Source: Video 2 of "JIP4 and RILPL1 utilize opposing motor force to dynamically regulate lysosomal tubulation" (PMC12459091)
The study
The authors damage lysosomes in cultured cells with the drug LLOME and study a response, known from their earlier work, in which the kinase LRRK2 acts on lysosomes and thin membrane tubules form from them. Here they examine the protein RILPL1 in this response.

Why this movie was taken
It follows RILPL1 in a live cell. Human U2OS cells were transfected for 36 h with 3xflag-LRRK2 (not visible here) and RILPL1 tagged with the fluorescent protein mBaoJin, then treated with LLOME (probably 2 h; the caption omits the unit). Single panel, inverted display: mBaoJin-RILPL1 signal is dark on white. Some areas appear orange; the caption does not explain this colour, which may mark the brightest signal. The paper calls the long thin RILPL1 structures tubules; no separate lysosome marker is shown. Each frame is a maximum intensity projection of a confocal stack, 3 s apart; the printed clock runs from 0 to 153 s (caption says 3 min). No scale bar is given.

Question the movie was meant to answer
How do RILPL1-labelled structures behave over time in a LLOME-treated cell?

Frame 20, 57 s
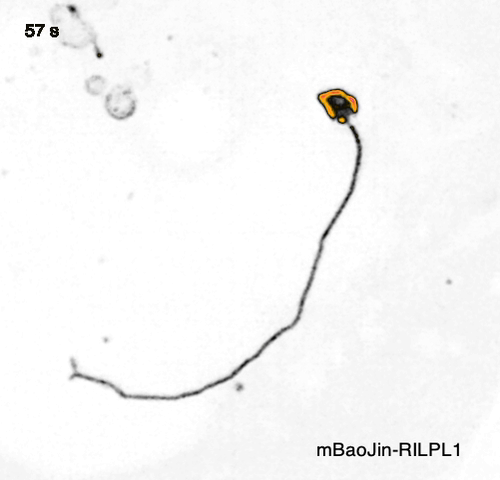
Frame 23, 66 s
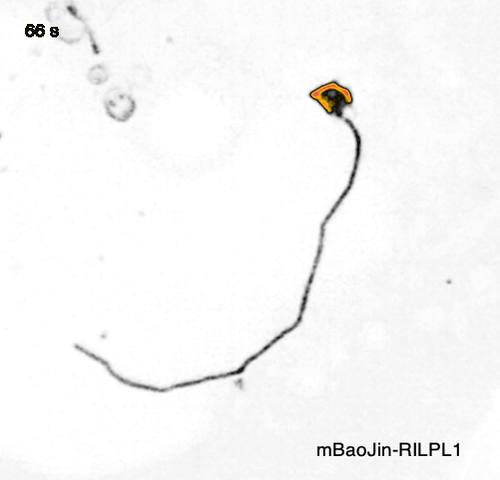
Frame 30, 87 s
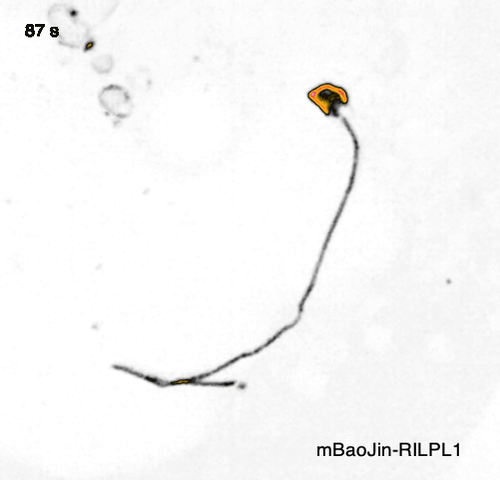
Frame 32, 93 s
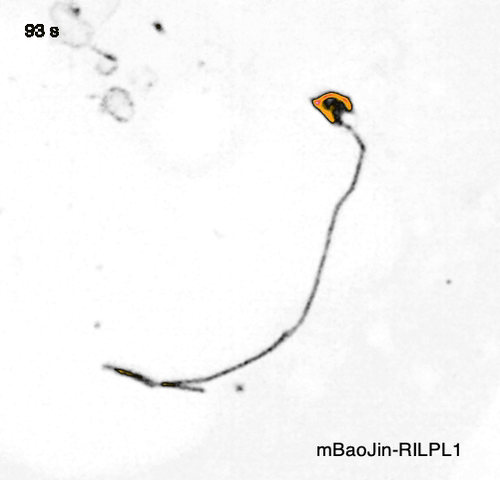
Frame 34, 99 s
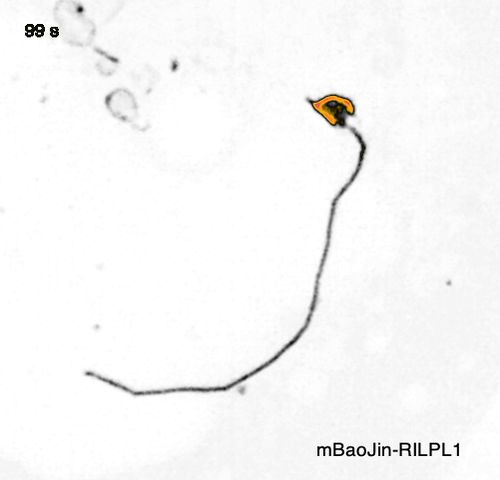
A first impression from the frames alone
A RILPL1-poor gap persists at the tubule base, yet the tubule stays in place and keeps responding. Seen: from about 57 s to the end, a very pale gap separates the brightest compartment from the tubule base, and a faint rounded outline lies beside it in later frames. The tubule neither drifts off nor loses its base position for over 90 s. The notes report nearly constant total signal on the inner tubule during recoil, so little RILPL1 seems to cross. Inference: either the neck is a constriction or a membrane domain that excludes RILPL1 and blocks its exchange, or the tubule was already cut at its base and is held there by a tether or neighbouring organelle. The second reading would make both parts free tubules.

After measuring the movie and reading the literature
Lysosomal tubule held by a pale neck
In one cell with damaged lysosomes, one long membrane tubule develops a short neck poor in the protein RILPL1 where it meets its parent compartment, yet for about 95 seconds it moves with that compartment; whether the membrane is still joined there is untested.

What cannot be tested comes first. The movie has no membrane marker, z planes or photobleaching, so continuity and exchange at the neck are not shown. The case is one long tubule in one cell.

What is seen is a pale neck that appears abruptly. Between 54 and 57 s the junction between the compact RILPL1-rich body and the long tubule dims, and it is below 0.7 of the tubule signal in 32 of 33 later frames against 0 of 19 earlier ones (another path gave 2 of 19). It is not an empty gap: signal stays above background in 33 of 33 frames and a thin bridge is visible when the display is stretched. A dim arc of unknown identity lies beside it.

The base stays put relative to the body. The body moves 29 px and the base follows at about 29 px distance for 96 s, with one outlying frame, while a static spot barely moves. In Video 5, the one JIP4 tubule with a base gap is displaced within 3-6 s. This makes a thin continuous neck my preferred reading, at about 55%.

Several results go against it. Blur would disguise a 3-px gap. When the mid-tubule ends abut or overlap after their apparent break at 72 s, the same kind of profile reads mostly 0.46-0.66, much like the neck; only after parting does it fall to 0.02-0.06. A bridge is therefore no proof of continuity. The neck dims as the base moves further from the body, which fits stretching or a widening gap. Onset also coincides with body movement and with a stub being taken in, so a change in projection remains possible.

Blocked exchange is weaker still. Constant total signal on the long tubule is reproduced, but the closed outer piece fails the same test, and the display is gamma-mapped and perhaps histogram-matched. One short side tubule, also with a pale neck, keeps its summed signal while halving in length over 12 s; slow diffusion would do the same.

The paper uses this movie only for dynamics and fission. In Fig. 6A one still tubule has a paler segment at its base, unremarked, but others in 6A-B and S3L show no evident gap, so this is not a general feature. Delayed base fission and stalled necks are known on endosomes, and diffusion barriers on scaffolded tubes in vitro. What remains new is a single example on a RILPL1 tubule.

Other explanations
1. Already cut and held by a tether, ER or shared microtubule: about 25%. FOR: blur model; cut mid-tubule ends stayed abutting or overlapping from 72 s to about 102 s and gave comparable dips; faint outline at the neck. AGAINST: those ends slid past each other and then parted; the base kept its place in all 33 frames.
2. Projection or display: the body shifts or tilts and uncovers an ordinary neck, helped by deconvolution, gamma and a saturated body: about 20%. FOR: onset coincides with the body rising about 14 px and a stub that lay over the base being taken in. AGAINST: no matched dip in 19 of 19 earlier frames with the same bright body; the cross-section sum falls as well; the dip keeps a fixed distance from the body. Leaving the stack is unlikely, as both sides remain visible.
3. A RILPL1-excluding domain of ordinary width: not separable from thinning without a membrane marker; counted within the 55%.

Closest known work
Nearest opened: PMC5412567. Endosomal SNX1 tubules break at the base, collapse or persist; over 80% break at ER crossings, and contact lasts longer without spastin. Same: a tubule base whose fission is delayed. Different: organelle, marker, no marker-poor neck found in the passages read. PMC9274145 (opened): actin-marked bud neck on late endosomes; buds stall before fission without type I coronins. PMC5576516 (opened): BAR scaffolds form diffusion barriers and pulled tubes are cut, often at scaffold edge or neck; in vitro, other proteins. PMC12459091 (source, opened): same tubules, no neck analysis. PMC11188082 (preprint, opened by keyword): only a reference-list hit. PMC9303997: listing only. The authors' ER-LYTL paper (2022b) was not found by search and not read. Left as new: one example of a RILPL1 tubule keeping its place beside its lysosome for 96 s with a RILPL1-poor neck.

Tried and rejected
Empty gap: rejected. Stage drift: rejected (the first static-spot attempt in a check used a wrong region). Residual bridge as proof of continuity: rejected, because abutting cut ends look similar and a 3-px gap fits. Conserved signal as proof of no exchange: rejected, because the closed outer piece fails the control and histograms look matched. Lateral co-motion further along the tubule: no correlation, uninformative.

